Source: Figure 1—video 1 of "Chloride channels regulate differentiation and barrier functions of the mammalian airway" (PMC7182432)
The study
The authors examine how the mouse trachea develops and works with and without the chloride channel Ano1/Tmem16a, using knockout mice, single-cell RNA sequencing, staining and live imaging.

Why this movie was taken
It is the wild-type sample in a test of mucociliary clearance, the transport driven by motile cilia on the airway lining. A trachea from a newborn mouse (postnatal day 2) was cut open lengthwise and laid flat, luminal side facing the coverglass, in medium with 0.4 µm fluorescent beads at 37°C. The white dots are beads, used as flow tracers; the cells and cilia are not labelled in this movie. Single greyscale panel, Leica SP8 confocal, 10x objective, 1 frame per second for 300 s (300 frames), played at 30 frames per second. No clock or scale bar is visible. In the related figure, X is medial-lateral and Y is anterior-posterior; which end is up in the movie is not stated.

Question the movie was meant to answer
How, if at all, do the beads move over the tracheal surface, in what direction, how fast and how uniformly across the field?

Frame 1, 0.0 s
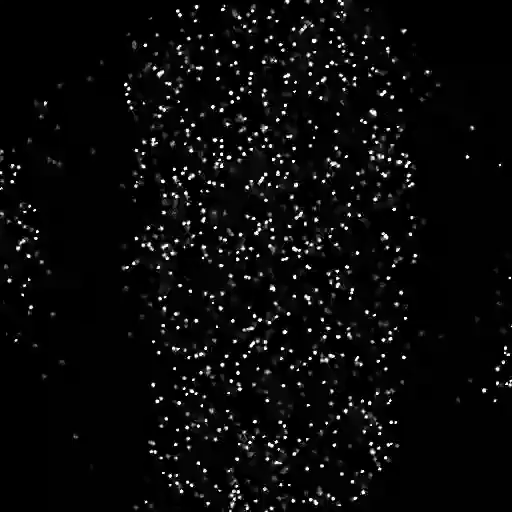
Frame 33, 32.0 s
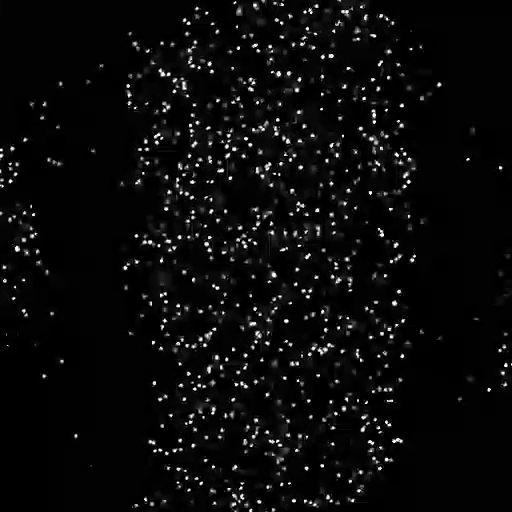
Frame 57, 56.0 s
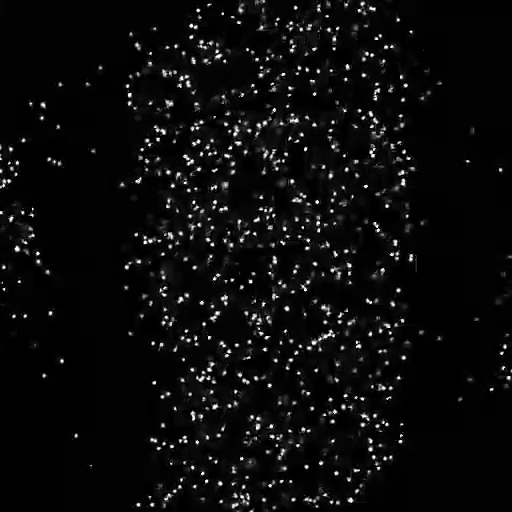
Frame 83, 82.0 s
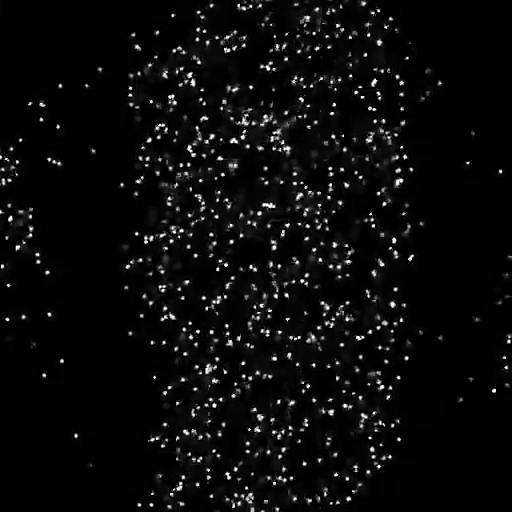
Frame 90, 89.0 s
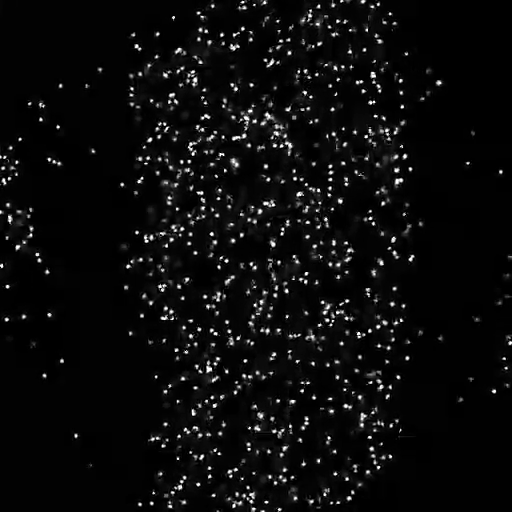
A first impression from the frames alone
One narrow converging stream dominates transport on a surface that otherwise creeps. Frames and earlier tracking: one heading is kept for 299 s. Beads in the stream covered about 14% of the strip width per half-minute early on, against 3-4% at mid-length, and beads on the slower side moved obliquely into the stream. Known: tracheal ciliation and planar polarity are still maturing around birth. Inference: a local patch of dense or well-aligned multiciliated cells may draw fluid in from poorly ciliated neighbours. Regional beat axes, uneven gap height under the coverglass or convection could give the same pattern.

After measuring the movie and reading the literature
Beads speed up and converge near one end
In one opened newborn mouse windpipe, tracer beads drifted slowly over most of the surface but moved over four times faster in an off-centre band near the proximal end, with beads on one side slanting into it. The authors' own flow map already shows this fast zone, and the movie cannot show its cause.

What could not be tested comes first. The movie shows beads only, from one wild-type trachea. No cilia were stained, nothing was remounted or made immotile, and there is no second wild-type movie. The report can say how beads moved, not why.

The observation holds in this sample. Of 250 fast tracks (above 0.8 px/s), 249 lie in the upper third of the strip. Core beads average 1.45 px/s in the first minute against 0.31 at mid-length, a ratio of 4.7 (95% 4.1-5.3) that is 6.8 (5.6-8.2) in the last minute. The core's heading hardly changes, and the left flank moves about 45-50 degrees toward it. Of 255 left-flank tracks, 196 end further right and 77 are seen to reach the stream's side; 34 leave over the top instead. The left side gives 25 of 64 net in-plane entries into the zone early on.

The wording needs trimming. The stream starts at about half the strip's width and later spans roughly 75-95 px, and it carries 31-38% of upward transport over the strip, so it leads without carrying most.

One feature was added: the right flank falls to 0.14 of its early speed, against 0.55 at mid-length and 0.80 in the core. The core slows too, and by some measures by about a third. Sticking contributes, since few flank beads still move late, but moving beads also slow. Off-tissue beads are mostly still, yet 26 of 90 moved more than 10 px, so slow outside flow is not excluded.

The proposed cause, a dense or well-aligned ciliated patch drawing fluid from poorer neighbours, fits but is untested. Tissue curvature, uneven gap or mucus loading fit as well. A flank that stalls in minutes warns against reading speed as anatomy (inference). I put uneven ciliary drive at about 50% and mounting at about 25%. The mutant movie lacks the stream (1 of 1231 tracks above 0.8 px/s), but differs in animal and genotype.

The source paper already plots the pattern: Figure 1C has the bright proximal zone and an oblique left arrow beside a straight one. Its text gives only mean directional flow in the passages read. Uneven, off-axis streams are described on mouse tracheal wall (PMC8959816). Two likely closer papers could not be opened. What is left as new is small: the counts, the lateral share and the stalling flank, in one trachea. The deciding test is imaging flow, remounting, then staining the same tissue for cilia and polarity.

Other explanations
1. Mounting geometry (curled tissue, uneven gap, nearby cut end): about 25%. For: luminal side faces the glass, the zone is at the frame edge, slowing is lopsided. Against: speed not ordered by bead brightness (a weak depth test), stable map. Untested: gap height.
2. Mucus loading or bead capture leaving one fast lane: about 15% as main cause, more likely as cause of the flank's stall. For: slow segments rise from 13 to 31%; 33 of 59 long right-flank tracks slow by more than 20%, 31 of them among the 44 centred after 90 s. Against: the fast zone is present in the first minute, when slow segments are fewest.
3. Falling beat frequency in a closed preparation: could explain the general decline (rapid decay in sealed chambers, PMC8008965), not the place of the stream. About 5% as main cause.
4. Convection, drift or tracking error: about 5%. Against: the typical off-tissue bead is nearly still (median speed 0.06 px/s), the two sides drift in opposite directions, and the tracker passes its control. For: 26 of 90 off-tissue tracks moved more than 10 px, so slow outside flow is not excluded.

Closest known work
Nearest opened: PMC7182432 (source) plots the same trachea's fast proximal zone and oblique path lines. Left as new: only the counts, the lateral share, and the stalling right flank.
PMC8959816 (opened in part): on mouse tracheal wall beads move cephalad as rafts or streams at different rates, often off the long axis. Same kind of uneven transport; differs in preparation, and no single converging zone or change over minutes in the passages read.
PMC12779159 (opened in part): simulates how ciliary density shapes transport on 100 um patches; a model, smaller scale.
PMC8008965 (opened in part): bead flow on opened flattened mouse trachea, dependent on polarity and beat frequency; no converging stream in passages read.
PMC12566158 (opened in part): method paper, no relevant map in passages read.
Tried, not in the open collection: Francis 2009 (PMC2692794) and Ramirez-San Juan 2020 (PMC9355487). Either may already show this.

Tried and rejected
Key-frame splices: no effect on steps. Tracker bias: rejected by synthetic control. Stuck beads as the whole reason for the flank's stall: moving beads there also slow gradually and the 90th percentile falls from 0.67 to 0.16 px/s; but only 5 of 18 late flank tracks still move, so sticking contributes. My first statement that off-tissue beads show no drift was too strong and is withdrawn. My first statement that the core keeps most of its speed is narrowed: its mean falls by 20% (5-33%), and more by other measures. The first core/mid intervals treated segments as independent; track-level intervals replace them. A large vertical feed is not needed in the first 97 s; later entries exceed exits and occupancy rises from 109 to 136 beads. Bead jitter as a depth or viscosity measure: confounded, not used.

